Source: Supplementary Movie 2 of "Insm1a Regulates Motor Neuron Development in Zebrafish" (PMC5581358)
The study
The authors disrupt insm1a, which encodes a zinc-finger transcription factor, with CRISPR/Cas9 in zebrafish embryos and ask what it does in the development of spinal motor neurons, especially the primary motor neurons and their axons.

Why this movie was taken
It is one of a pair of confocal time-lapse movies, control and insm1a mutant, made to follow the motor neurons in living embryos. By the supplement list this one is the mutant; the main text cites the two movies less consistently, so the genotype is likely but not certain. The embryo carries Tg(mnx1:GFP)ml2, in which motor neurons, including their axons, are labelled with GFP (green). There is a single panel. The printed clock runs from 0 to about 10 h 45 min over 44 frames, so about 15 min per frame if evenly spaced. The embryo's age at the start is not stated for the movie. Scale bar 50 µm. The small colour bar at lower right is not explained.

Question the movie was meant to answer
How do the GFP-labelled cells and their axons behave over time in an insm1a mutant embryo?

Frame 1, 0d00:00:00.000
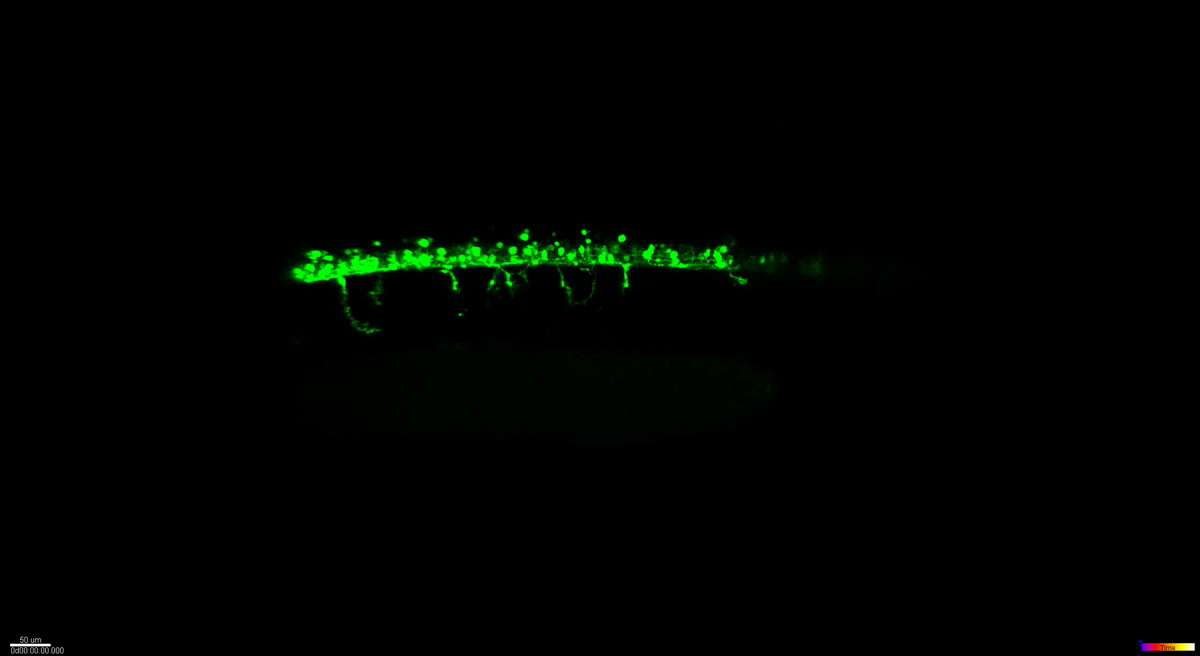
The spinal motor neurons of this zebrafish embryo are caught while wiring the trunk muscle. In normal embryos, each spinal hemisegment has a few large primary motor neurons. Their axons leave the cord at a shared exit point and grow to the level of the horizontal myoseptum, then diverge: CaP continues into ventral muscle, MiP turns dorsally, and RoP stays near the middle. Smaller secondary motor neurons follow later. The growth cones read guidance cues from muscle and its precursors, using receptors set by the neuron's transcriptional programme. Insm1a probably acts in that programme, so its loss could affect motor neuron formation, axon growth or pathfinding.

Here mnx1:GFP already fills a dense band of cell bodies along the cord, so many cells have switched on the motor neuron reporter, which in this line may also mark some interneurons. A continuous labelled tract runs along the cord's ventral edge. Outgrowth is uneven: most axons reach only about 20–50 µm, while one, probably toward the head, extends about 70 µm ventrally before bending sharply toward the tail. Further along, two axons seem to join in a loop, though they may only overlap in projection. Exits are irregularly spaced, some neighbours over 100 µm apart against a steady 60–67 µm along most of the study's control embryo, though both body sides may be superimposed. Immaturity could explain the short axons. Control axons also turn tailward in ventral muscle, so the bend alone is not misrouting; the loop is a stronger hint.

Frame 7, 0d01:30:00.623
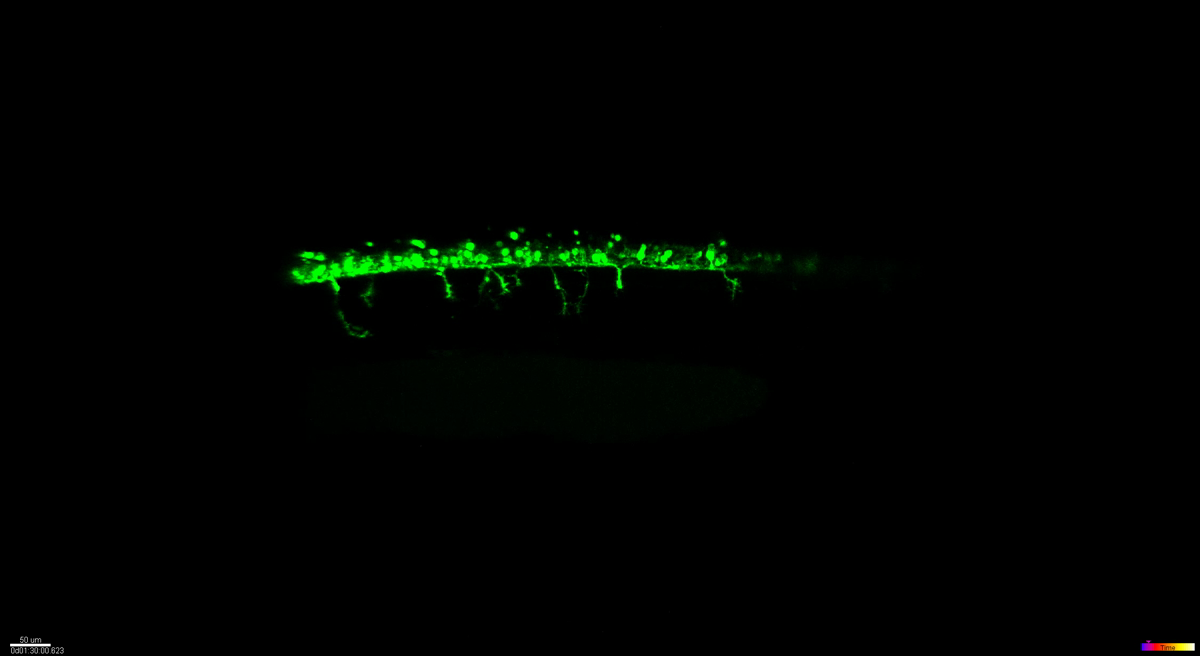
The motor axons are advancing at very different rates, so their growth cones seem to make separate decisions to extend or pause. The most caudal axon gains most: its tip, first angled along the body axis, turns ventrally and takes the axon's reach from about 20 to 35 µm, near 10 µm per hour. An axon behind the long rostral one lengthens slightly, while the short, thick axon just rostral to the most caudal one barely advances. The long rostral axon keeps its sharp bend and gains no clear length, so its tip has probably stalled.

The loop noted earlier has opened into two strands with separate tips, both extending ventrally by about 10 µm, so it was probably a transient contact or overlap rather than a stable join.

Caudal growth fits the normal head-to-tail order of maturation. Short axons elsewhere that scarcely advance are harder to explain by youth alone; weakened responses to muscle-derived cues are possible, but a control is needed.

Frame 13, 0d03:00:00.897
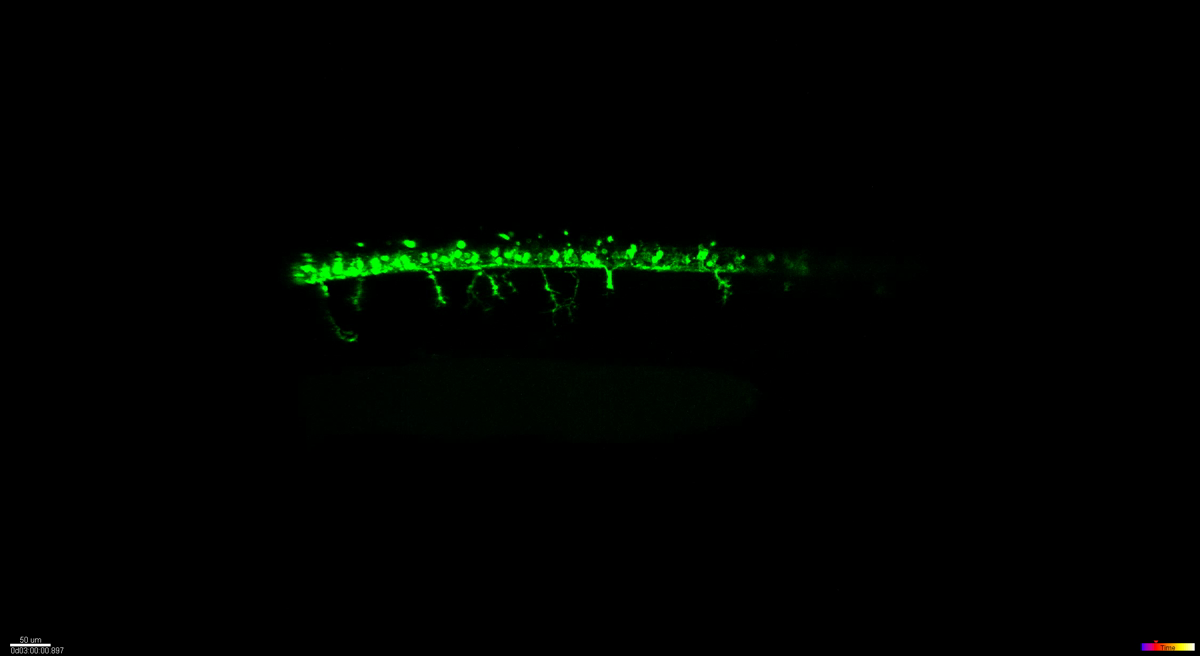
The motor axons are now changing more by branching than by lengthening. The neighbouring pair that separated earlier puts out fine side branches into the gap between them. From about 2 h 15 min these branches appear to meet or overlap, forming a lattice, so the pair's contacts seem to recur rather than being the one-off my last note implied. One branch also reaches about 10 µm further ventrally. Growth cones and shafts normally probe with filopodia and prune most of them. In wild-type CaP axons, though, lasting branches first form by a split of the growth cone at the ventral edge of the muscle, and later ones stay on the distal shaft (PMC3549987). If these branches last, arborising so near the cord would be early or misplaced.

The short, thick axon still gains no clear length after three hours, which makes a sustained pause more likely than a brief one. The long rostral axon keeps its bend. The most caudal bright axon adds only a little, reaching about 40 µm, while faint processes appear below the cord behind it, probably younger axons emerging. Outgrowth therefore continues, but unevenly.

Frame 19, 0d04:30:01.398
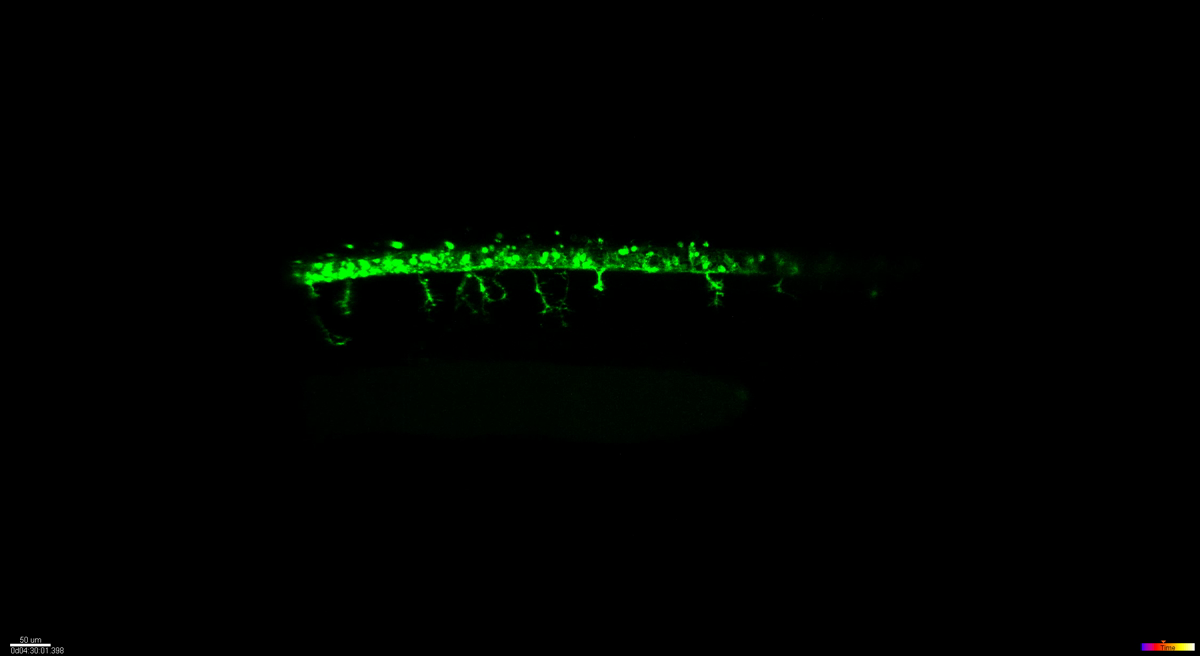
The motor axons are still adding and rearranging branches more than gaining lasting length. In the group rostral to the branched pair, a fine branch curves back toward the thicker axon beside it. The two meet or overlap by about 3 h 30 min and stay so for the next hour, so this is steadier than a probing filopodium. Adhesion between axons, or failure to find a forward path, could turn the branch back; projection overlap remains possible. The pair still appears bridged near its tips, but the ventral branch of its rostral strand has faded back by more than 10 µm, as expected when a growth cone prunes one of several paths. The axon rostral to the looped group instead pushes a faint process about 15 µm beyond its bright end.

The short, thick axon has now held its length for four and a half hours, though its end is slightly broader, as a paused growth cone might be. The long rostral axon stays bent.

Caudally, one of the faint processes has become a distinct axon about 25 µm long, and nearby cord cells are brighter. New segments therefore still send axons out, so exit from the cord is not generally blocked; sustained extension appears weaker, pending a control.

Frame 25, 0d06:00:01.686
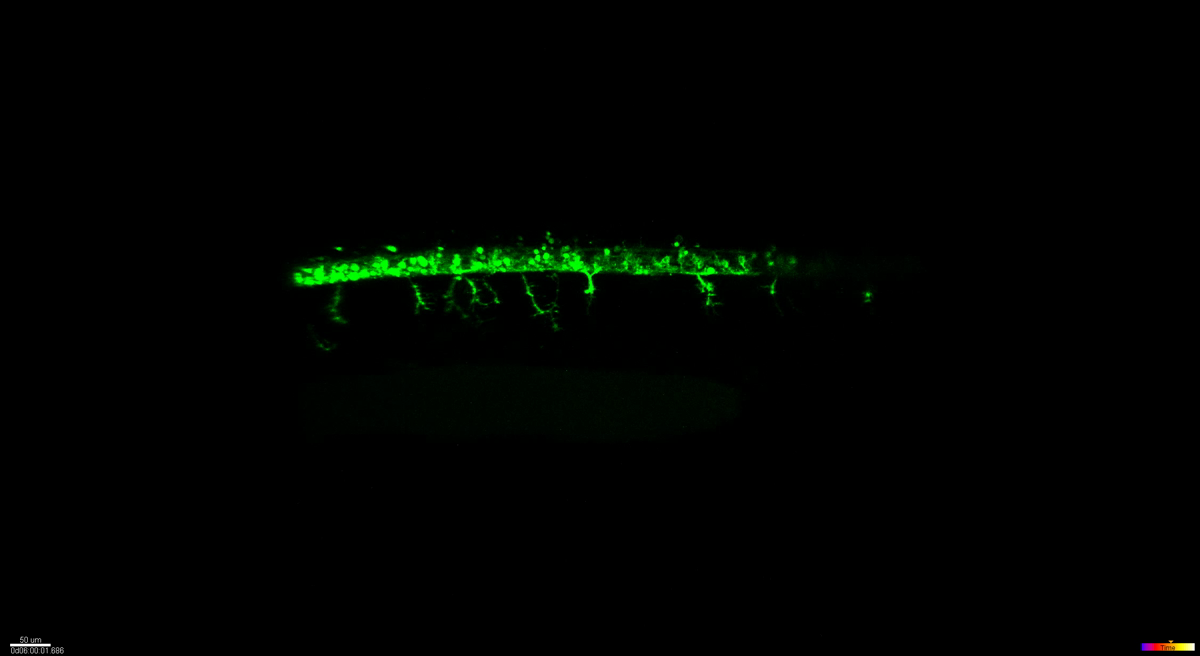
Several motor axons resume advancing, each by a thin leading process beyond a thicker shaft. The short, thick axon ends its long pause: from about 5 h 30 min a faint process runs ventrally past its blunt end, and by 6 h it takes the axon's reach from about 30 to 50 µm. Its growth cone has probably regained traction, or a later axon is following the shaft. The axon just caudal to it puts out a spray of fine branches from its tip, and the newer axon beyond extends a thin thread to about 45 µm. In the looped group, the thicker axon also lengthens below the persistent loop and bends a faint branch toward the tail.

Other axons select among branches. The bridge in the pair has lasted throughout, its forks have thinned, and the rostral strand now runs obliquely into its neighbour's distal end; the caudal strand's proximal shaft is dimmer. The axon rostral to the looped group adds side branches toward the tail while its faint leading process fades, so not every advance is kept.

The long rostral axon's shaft fades as the embryo drifts toward the imaging edge, so this cannot be read as retraction. Far caudally, an isolated mnx1:GFP-positive structure below the cord brightens; it could be a young growth cone or a cell.

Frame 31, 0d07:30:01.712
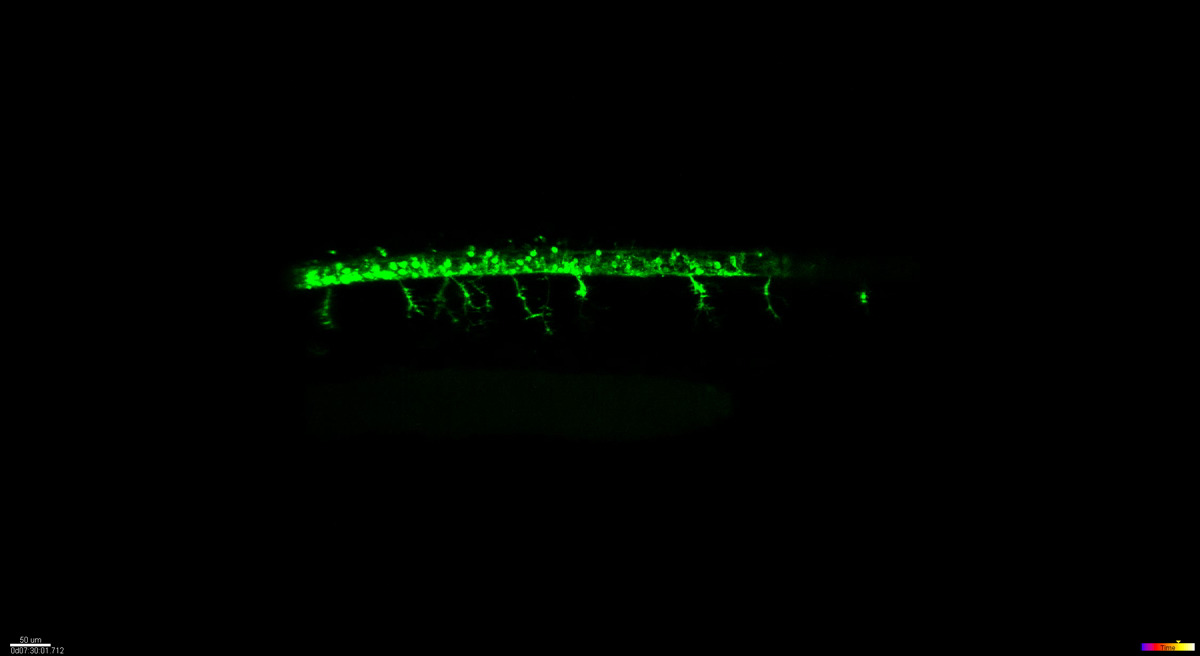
Growth continues most strongly in the caudal half of the trunk, while more rostral motor axons mainly reinforce existing branches. The short, thick axon's new process has persisted, reaching about 60 µm, and a fine side branch now leaves it toward the tail, so this growth cone is exploring rather than stalled. The axon caudal to it spreads its terminal spray into a fan about 55–65 µm below the cord. The newest connected axon, first clear about three hours ago, reaches just over 50 µm; since its tip had already come close to this level, most of the change is thickening, as GFP-filled cytoplasm and cytoskeleton fill the path behind the growth cone.

In the branched pair, the bridge strengthens while the caudal strand's proximal shaft dims further, leaving the distal tip seemingly continuous with the rostral strand. One route may be stabilising as the other thins, though overlap or a change in depth could look alike. The axon rostral to the looped group bears more short side branches without a lasting gain in length.

The long rostral axon has now nearly drifted out of the imaged region. The clear shaft near that edge belongs to its caudal neighbour, which has lengthened to nearly 50 µm. The isolated far-caudal structure brightens without clearly advancing.

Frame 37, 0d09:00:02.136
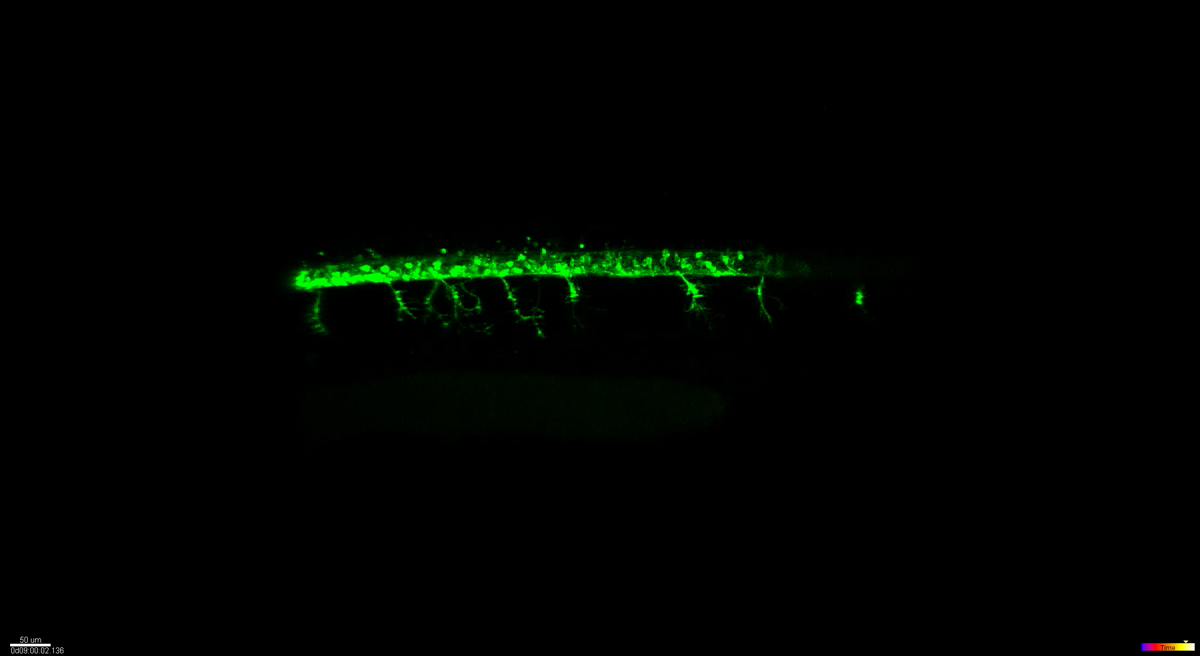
The looped group now builds a terminal arbor. The thin process that had grown below its persistent loop branches further, and over about an hour a fine arbor fans toward the tail. This is probably terminal branching as microtubules and GFP enter filopodia, so these axons are not simply trapped near the cord. The axon caudal to the short, thick one elaborates a similar fan, adding twigs along its shaft as well as at the tip. In wild-type CaP axons, lasting branches stay on the distal shaft (PMC3549987), so side twigs this close to the cord may be misplaced if they last.

In the branched pair, the caudal strand's proximal shaft no longer dims but holds as a thin, faint thread. The rostral strand slopes continuously to the former shared tip, so one route is favoured without the other being lost. The newest connected axon gains only about 5 µm, so its advance has slowed. The short, thick axon keeps its thin process and tailward branch with little new length.

The last trace of the long bent axon leaves the imaged region. Its former neighbour lengthens by about 5 µm and curves slightly tailward. The isolated far-caudal structure brightens and lengthens slightly dorsoventrally, without visibly connecting to the cord.

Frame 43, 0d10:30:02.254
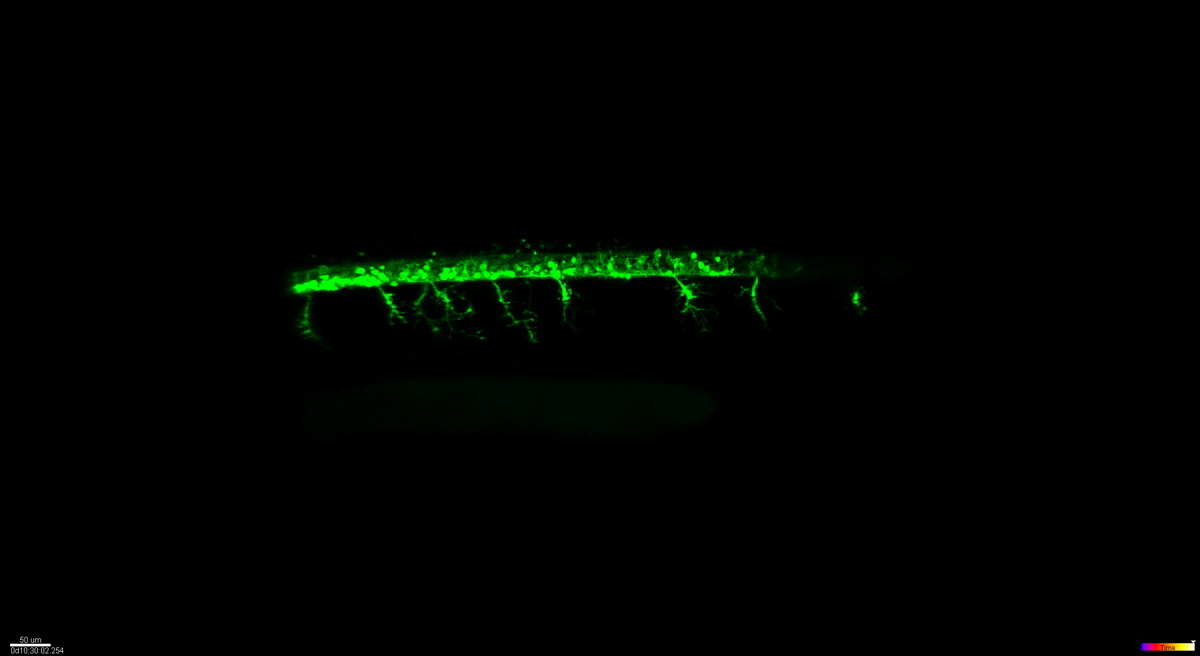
The short, thick axon consolidates the process it sent out hours ago. The thin strand ventral to its blunt end brightens about twofold after 9 h while the reach stays near 60 µm, so cytoplasm and microtubules are probably filling an established path rather than a new tip advancing; a change in depth could add to it. Fine side branches toward the tail also become clearer.

The axon caudal to it carries the broadest arbor, with thicker terminal branches spreading toward the tail to nearly 70 µm below the cord. The newest connected axon thickens and sprouts side branches with little lengthening, so branching again outpaces extension.

The isolated far-caudal structure now sends short, fine processes ventrally and toward the tail, favouring a growth cone or axon end over a rounded cell. No link to the cord is visible, but the cord itself dims there, and in the control embryo the most caudal axons also appear as detached segments.

In the looped group, the rostral strand becomes more continuous toward the ventral arbor. The axon at the rostral imaging edge sends a faint process tailward beyond its bright end, toward 70 µm: this is forward growth, with a tailward turn like those of control axons. Outgrowth is thus slow and uneven but still plastic.

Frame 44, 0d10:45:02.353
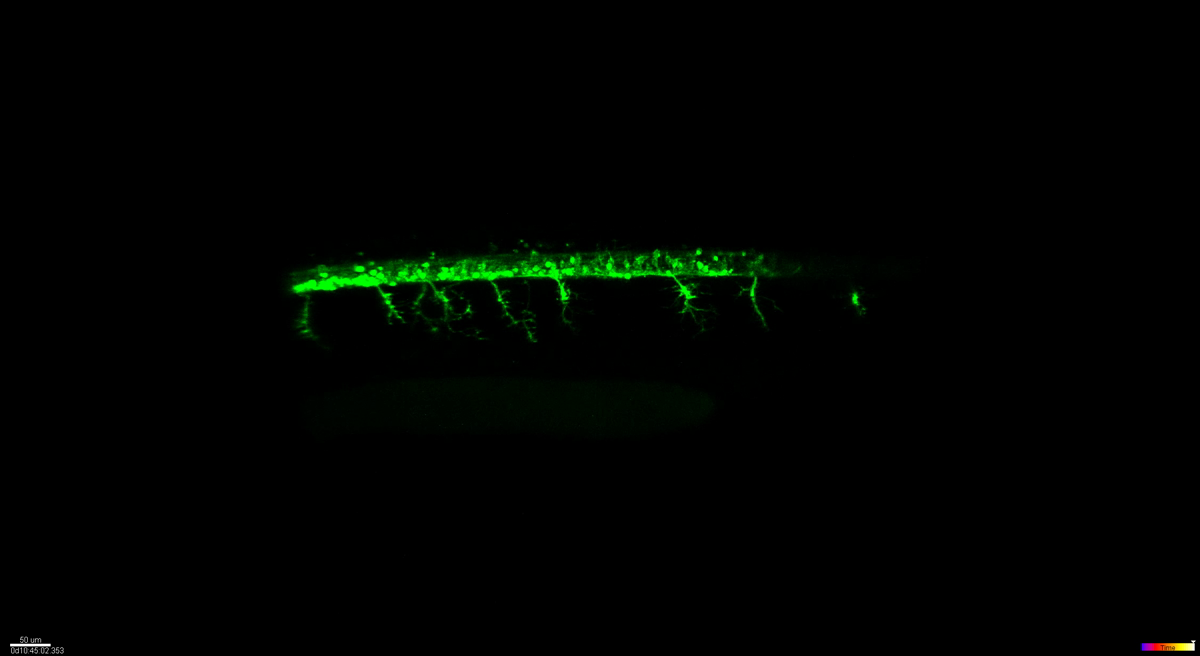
The motor axons hold their overall layout over this last 15 minutes, with only fine branches being adjusted. In the looped group, the thicker axon's shaft brightens beyond its main branch point and its tailward terminal branch persists, while a fine ventral twig beside that branch fades. Selective stabilisation with loss of a weaker twig would explain this, although so small a change could also come from focus. The short, thick axon keeps its ventral process and side branches, and the fan-shaped arbor caudal to it is unchanged. The isolated far-caudal structure still shows no link to the cord.

Over nearly eleven hours, these neurons kept mnx1:GFP on, sent out axons and branched, so neither exit nor branching was abolished. The axons that stay in view end about 50–80 µm below the cord, with side branches close to it and recurring contacts between neighbours. The control embryo's main axons, imaged as long, end about 95–110 µm below the cord on shafts with far fewer long side branches. If this is the mutant, insm1a may support sustained extension and restrain early branching, but one embryo of each, with ages unstated, cannot prove it.

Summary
Spinal motor neurons wire trunk muscle by sending axons out of the cord, guided by cues that their growth cones read. At 0 h, mnx1:GFP already fills the cord and unevenly long axons have emerged. Over the first 3 h the caudal bright axon turns ventrally and lengthens, while the neighbouring pair opens its loop and then forms branched contacts. From 3 to 6 h a new caudal axon emerges, the pair's fine branches thin out around one bridge, and the short, thick axon ends a pause of about 5 h 30 min with a thin process that nearly doubles its reach. From 6 to 9 h the caudal axons and the looped group build branched terminal arbors. By the end, branching and thickening outpace lengthening.

Axons that stay in view gain roughly 15–55 µm, so growth was slow rather than absent. The long rostral axon drifted out of the imaged region; the axon there from about 7 h 30 min is its lengthening neighbour, so neither pruning nor regrowth of the bent axon was shown.

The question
The movie answers the question largely for axons and partly for cells. GFP-labelled cells persist along the cord, though the bright bodies near its dorsal edge become fewer, by cell change or by drift in depth. Their axons exit, extend slowly and unevenly, branch close to the cord and repeatedly contact or overlap neighbours, ending about 50–80 µm below it. The 0 and 3 h frames show the loop and bridging; 6 h shows emergence and renewed extension; 9 h onward shows arborisation. In the companion control movie, main axons along most of the trunk leave the cord every 60–67 µm, grow from about 55 to 95–110 µm below it and carry few long side branches. Tailward bends occur there too, so they are not themselves a defect. The contrast fits a mutant, but with one embryo each, unstated ages and unassigned neuron subtypes it shows association with insm1a loss, not cause.

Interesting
1. A stretch of about 130–150 µm caudal to the short, thick axon, about two control segment lengths, never shows an exit despite labelled cord cells. One segment may lack a primary motor neuron or its exit. Moderate confidence in the gap, low in the cause; test with a somite marker, islet probes and imaging of both sides.

2. Lasting branches near the cord, with one strand of the pair leaving midway between its neighbours, resemble plexin A3 and turnout mutants, whose axons exit ectopically and branch too early and too proximally (PMC3549987). Insm1a loss might weaken the same semaphorin–plexin response. The odd strand thins between about 3 and 7 h but persists as a faint thread, so it is not eliminated; an axon from the opposite side in projection is the main alternative. Low confidence; examine z-stacks, label single neurons and measure plexin A3 expression.

3. The short, thick axon extends after pausing for over five hours, through a process much thinner than its shaft. Its own growth cone may have recovered, or a secondary axon may have followed its shaft. High confidence in the delay, low in which; photoconvert the original neuron, or restore insm1a in single neurons and time their growth.

